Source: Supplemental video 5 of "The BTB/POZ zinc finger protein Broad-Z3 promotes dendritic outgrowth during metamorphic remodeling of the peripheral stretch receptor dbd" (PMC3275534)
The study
The authors film an identified sensory neuron of the Drosophila abdominal body wall, the dorsal bipolar dendrite neuron (dbd), in living pupae while it builds its adult dendrites, and test what forced expression of the Z3 isoform of the transcription factor Broad (BrZ3) does to it.

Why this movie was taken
It shows a dbd neuron made to express BrZ3 during the later part of dendrite growth. C161-GAL4, active in a subset of multidendritic sensory neurons including dbd, drives BrZ3 and the membrane marker mCD8::GFP (shown as white on black); muscle and epidermis are not labelled. Single panel; each frame is a projection of a two-photon z-stack. In the paper's figures dorsal is up and anterior is left. The caption gives 50 to 64 h after puparium formation, one stack every 30 min, but this file has only 10 frames, so the exact time of each frame is uncertain. No clock or scale bar is visible in the two frames checked.

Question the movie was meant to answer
How do the dendritic branches of a BrZ3-expressing dbd neuron behave over this period, and where?

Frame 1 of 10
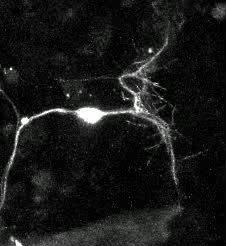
The dbd neuron is a stretch receptor in the abdominal body wall: its dendrites report deformation of the tissue, and its axon carries that signal to the central nervous system. During metamorphosis it replaces its larval dendrites. In this study's control film, normal dbd neurons of 50 to 64 h carry one slim posterior process with few side twigs. This neuron is forced to express BrZ3, a zinc-finger factor that many immature central neurons carry before they elaborate adult arbors, and that causes exuberant sprouting when forced into clock neurons (PMC2780399). The movie asks whether its branches keep extending, retract or stabilise, and where.

The neuron already has a spread, branched arbor, unlike the control. From the soma, the process heading anteriorly and then ventrally is probably the axon joining the nerve; the small bright swelling at the junction is unidentified. The opposite process is the primary dendrite, which forks into long dorsal and ventral limbs. The dorsal one is sharply kinked, and fainter strands behind the kink outline a loop. Near the fork, mCD8::GFP resolves parallel strands, so some branches run bundled together. Fine twigs leave these limbs, mostly posteriorly, and one thin process runs anteriorly from the kink, above the soma. They look like exploratory branches, but one frame cannot show growth. Their substrate, muscle or epidermis, is unlabelled.

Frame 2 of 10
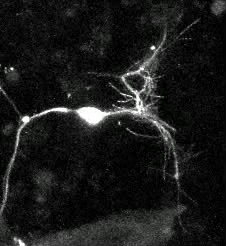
The BrZ3-expressing neuron is remodelling its fine branches while keeping its main scaffold: soma, axon, primary dendrite and both limbs hold their layout, so the turnover is confined to higher-order dendrites. On the dorsal limb, the long posterior twigs have gone or shortened, while several new ones point anteriorly toward the soma. The thin anterior process from the kink has lost about half its visible length. Elsewhere the neuron has gained reach, with a straight process off the distal dorsal limb, thin extensions at the ventral limb's end and a longer anterior branch from the ventral limb.

Loss and gain side by side suggest exploratory branching, probably actin-driven protrusion with microtubules stabilising only the limbs. The loop beside the dorsal kink, faintly outlined before, now has a stronger posterior side; its strands may adhere to one another, or merely overlap in projection. In the study's control film, filopodia are mostly over by about 51 h, so this vigorous branching is probably an effect of BrZ3, though that rests on one neuron set against two.

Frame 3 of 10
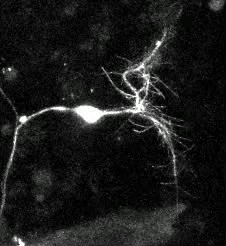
The BrZ3-expressing neuron keeps exchanging side branches without settling on a new territory. Much of the reach noted earlier was temporary: the straight process off the distal dorsal limb is gone, and so is the extension beyond the ventral limb's end, though a dim tip could have left the imaged depth. One thin oblique twig near that end is still there, at nearly the same place, so a few fine branches can last an interval. The long strand beside the ventral limb has disappeared.

Growth is strongest nearer the fork. One anterior twig at the base of the dorsal limb has lengthened and brightened into a curved branch, perhaps because microtubules have entered it, while the shorter twigs below it have withdrawn. New twigs fan posteriorly from the dorsal loop and the proximal ventral limb, and fine side twigs appear farther along the ventral limb.

The loop persists, which makes a chance alignment of brief twigs less likely but does not prove adhesion. With branches forming all along the limbs, new outgrowth is evidently not restricted to the tips.

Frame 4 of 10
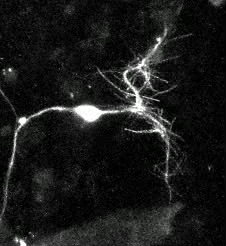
The BrZ3-expressing neuron is still exchanging most of its twigs, with a few lasting another interval. The curved anterior branch at the base of the dorsal limb has survived and lengthened slightly; whether it is stabilised or simply between growth and retraction cannot be told from one interval. On the ventral limb, one longer, thicker anterior branch stands where there were two thin ones; they may have bundled together, or one withdrew while the other grew.

Most posterior twigs have been replaced. New ones leave the base and distal part of the dorsal limb, and a fine tangle surrounds the distal ventral limb, so protrusion remains widespread.

The scaffold is less fixed than it looked. The distal ventral limb has shifted anteriorly by about a quarter of the soma's length while the soma stayed put, perhaps through changing tension or attachment, and its thread-like end is becoming brighter and more solid. The dorsal loop persists, but its posterior strand no longer reaches the fork and its lower link has thinned, so any adhesion there is probably reversible.

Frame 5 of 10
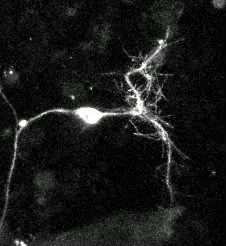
The BrZ3-expressing neuron has withdrawn most of the long side branches near its fork and now carries shorter, more branched twigs close to its limbs. The curved anterior branch at the base of the dorsal limb is gone, with only a tuft of short twigs there, so its length and brightness did not predict survival. Posteriorly, straight twigs have given way to a fine, forked thicket between the dorsal loop and the fork, suggesting that new twigs branch again before reaching far. Whether they adhere to one another or only overlap in projection is unclear.

On the ventral limb, the anterior branch persists but is shorter and partly split into strands, which favours bundling over growth of a single branch. The distal tangle has largely cleared, leaving sparse twigs. The limb's distal end, a faint thread at first, is now much brighter although the axon has dimmed, so the neuron is probably consolidating a path it had already laid rather than gaining territory. Both limbs reach about as far as before.

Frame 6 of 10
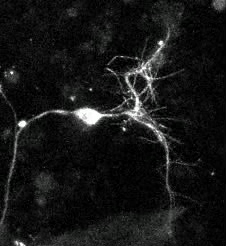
The BrZ3-expressing neuron has again sent out long branches, so the withdrawal just seen was not the start of a compact arbor. Anterior to the dorsal limb, two long, bent branches now end almost tip to tip. They may have stopped on meeting, or they may be one branch dipping out of the imaged depth. Another runs from the limb's base back toward the soma. Posteriorly, the forked thicket has been reduced to fewer, straighter strands around the persisting loop, one extending well outward, and a thin strand now crosses part of the loop's interior.

At the fork, the ventral limb's strands have spread apart and join the primary dendrite nearer the soma, which suggests a bundle partly unzipping through weak adhesion or altered tension. The limb's anterior branch has nearly gone, while thin posterior twigs have appeared distally, one close to where an oblique twig stood before, so exploration again reaches beyond the fork. The main limbs still keep their extent.

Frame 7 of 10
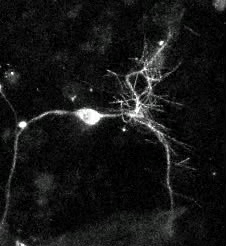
The BrZ3-expressing neuron is putting out a dense new crop of short twigs around the fork while keeping several longer branches, so bushy and long, sparse growth coexist in one arbor. Anterior to the base of the dorsal limb, new forked twigs replace the branch that ran toward the soma, and one hooks across the primary dendrite. Posteriorly, many twigs fan from the fork and the lower loop, and fine strands bridge the distal limb to the long posterior branch. The strand across the loop now spans it.

Of the two branches that nearly met, the upper has withdrawn to a short stub while the lower kept its tip in place, which favours two separate branches and perhaps local attachment of the lower one. The long posterior branch and both distal ventral twigs also persist, one now clearly forked. Protrusion remains strongest near the fork, perhaps because membrane and cytoskeletal supply are richest there, and the main limbs keep their extent.

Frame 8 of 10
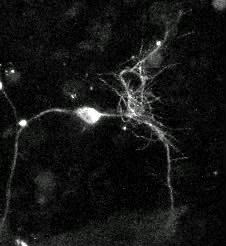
The BrZ3-expressing neuron is concentrating fine branches around the fork without building outward. The short, straight posterior twigs have given way to a curled meshwork between the lower loop and the fork, while the dorsal limb's base looks less distinct within it. Some of its strands have probably separated and mingled with new twigs, though projection may exaggerate the tangle.

The dorsal limb's base, kink and loop have moved together toward the soma by about a quarter of the soma's length, while the soma and ventral limb stayed nearly still. The fork is thus being displaced locally, probably by changing tension or attachment. The long anterior branch now ends farther anteriorly; it may have grown or been carried by the limb, so firm attachment of its tip looks doubtful. Beside it, the thin process from the kink, recently short and faint, reaches out again. The hook across the primary dendrite persists and now appears continuous with the long branch.

The ventral limb has new curved anterior twigs near the fork, but distally the forked twig is reduced to one prong and the other has disappeared. The long posterior branch survives, so turnover remains uneven.

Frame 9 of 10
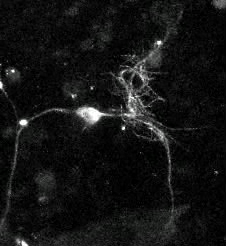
The BrZ3-expressing neuron has withdrawn the long branches it had kept longest and is filling the space near its limbs with interconnected-looking twigs. The posterior branch from the dorsal loop and the long anterior branch are both gone, so lasting several frames did not mean they were permanent. Part of the hook across the primary dendrite remains without the anterior branch.

The strand crossing the dorsal loop, thin and partly lost a frame earlier, is strong again and divides it in two, and posterior twigs outline an angular mesh with a forked tip. Dendrites may be adhering where they meet, but projection could also create these closed shapes. Short twigs crowd the dorsal limb just beyond the kink, and the ventral limb's anterior twigs now curve back alongside it.

Outward growth has not stopped: one thin process near the fork now runs far posteriorly, apparently extended from a shorter twig. The distal ventral prong has gone. The main limbs still reach about as far; the distal dorsal one is dimmer, but so is the axon, so this need not mean local withdrawal.

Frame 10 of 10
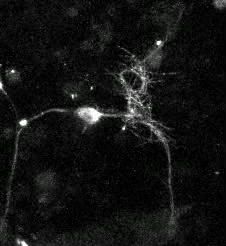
The BrZ3-expressing neuron ends the movie by drawing its fine branches into a compact meshwork beside the fork while still sending out new ones. The far-reaching posterior process has gone, with only short twigs at its base. The angular mesh has given way to a narrower lattice that spans from the dorsal loop to the ventral limb, with a fairly straight posterior edge. That edge could follow an unlabelled tissue boundary or reflect branches adhering to one another. The loop has rounded, and its dividing strand has faded, so that contact was weak or only projected.

A new straight process runs anteriorly and dorsally from above the loop, and a beaded posterior twig reaches slightly farther, so protrusive machinery remains active. The ventral limb's curved anterior twigs persist.

Across the movie, growth and withdrawal continue mostly near the fork, without lasting gain in reach. The main limbs endure; the distal ventral limb is nearly bare but more solid than at the start. Control dbd neurons of this study, at 50 to 64 h, keep a single slim process with few twigs, so the paired limbs and prolonged branching are probably effects of BrZ3.

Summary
The dbd neuron is a stretch receptor whose adult dendrite is rebuilt during metamorphosis. Here it is made to express BrZ3. It keeps a lasting scaffold of axon, soma, primary dendrite and two long limbs, and tests the surrounding space with short-lived, probably actin-based twigs. The timing is unresolved: ten frames spread over 50–64 h would be about 1.5 h apart, but in the companion movies one frame is one 30 min stack, which would give only 4.5 h here.

- Frames 1–4: long twigs come and go along both limbs, and a loop already outlined beside the dorsal kink strengthens.
- Frames 5–7: short, forked twigs and longer ones coexist, and growth is densest near the fork.
- Frames 8–10: the longest side branches withdraw, and a meshwork fills the space from the loop to the ventral limb. Outer twigs decline more than overall dimming explains.

The ventral limb shifts anteriorly by frame 4. Its distal end turns from a faint thread into a solid, nearly bare process, most clearly by frame 5. Both limbs keep their reach.

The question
Higher-order branches keep extending and withdrawing, anteriorly and posteriorly, mostly around the fork and proximal limbs, and in frames 1–7 farther out too. Few last: the curved anterior branch of frames 3–4 is lost by frame 5, and the long posterior branch of frames 6–8 is gone by frame 9. The neuron gains no lasting reach but consolidates its ventral limb, and fine branches end concentrated beside the fork.

The study's control film gives the contrast. Two normal dbd neurons at 50–64 h have a single slim posterior process, and their filopodia are mostly over by 51 h according to its caption. The two limbs and prolonged, ectopic branching are therefore probably effects of BrZ3. This fits the fork seen in BrZ3 neurons filmed from 25 to 50 h, and the exuberant sprouting of clock neurons forced to express BrZ3 (PMC2780399). It still rests on one neuron here, in a different animal from the controls.

Sampling is too coarse for growth rates or brief events. Muscle and epidermis are unlabelled, so the substrate is unknown.

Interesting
1. Persistent loop and late lattice. The loop is faint in frame 1 and lasts to frame 10; a strand crosses it from frame 6, clearest in frames 7 and 9. By frame 10 a mesh with a straight posterior edge lies below it. Dendrites may adhere to one another, as the folding back into bundles described for another BrZ3 neuron suggests, or follow a tissue boundary. I am fairly sure the loop is real, less sure of contact. Single optical sections, two-colour labelling of separate branches, and muscle and epidermal markers would test this.

2. A sudden step of the fork. Between frames 7 and 8 the dorsal limb's base, kink and loop move together toward the soma by about a quarter of the soma's length, while soma and ventral limb stay put. Release of an attachment or a pull from tissue could do this. The movement is clear, its cause is not. The primary dendrite dims no more than the nerve, so bleaching or weaker driver activity explains that better than local thinning. Markers for muscle attachment and shorter intervals would help.

3. A short process from the soma. A ventral stub emerges from the soma's glare from about frame 5 and is clear in frames 8–10. It was probably hidden earlier rather than newly grown. Another BrZ3 neuron, filmed to 50 h, also has thin ventral processes beside its soma, and neither control shows obvious ones, so ectopic sprouting is plausible. Confidence is low to moderate. Single-cell labelling at lower exposure would tell.

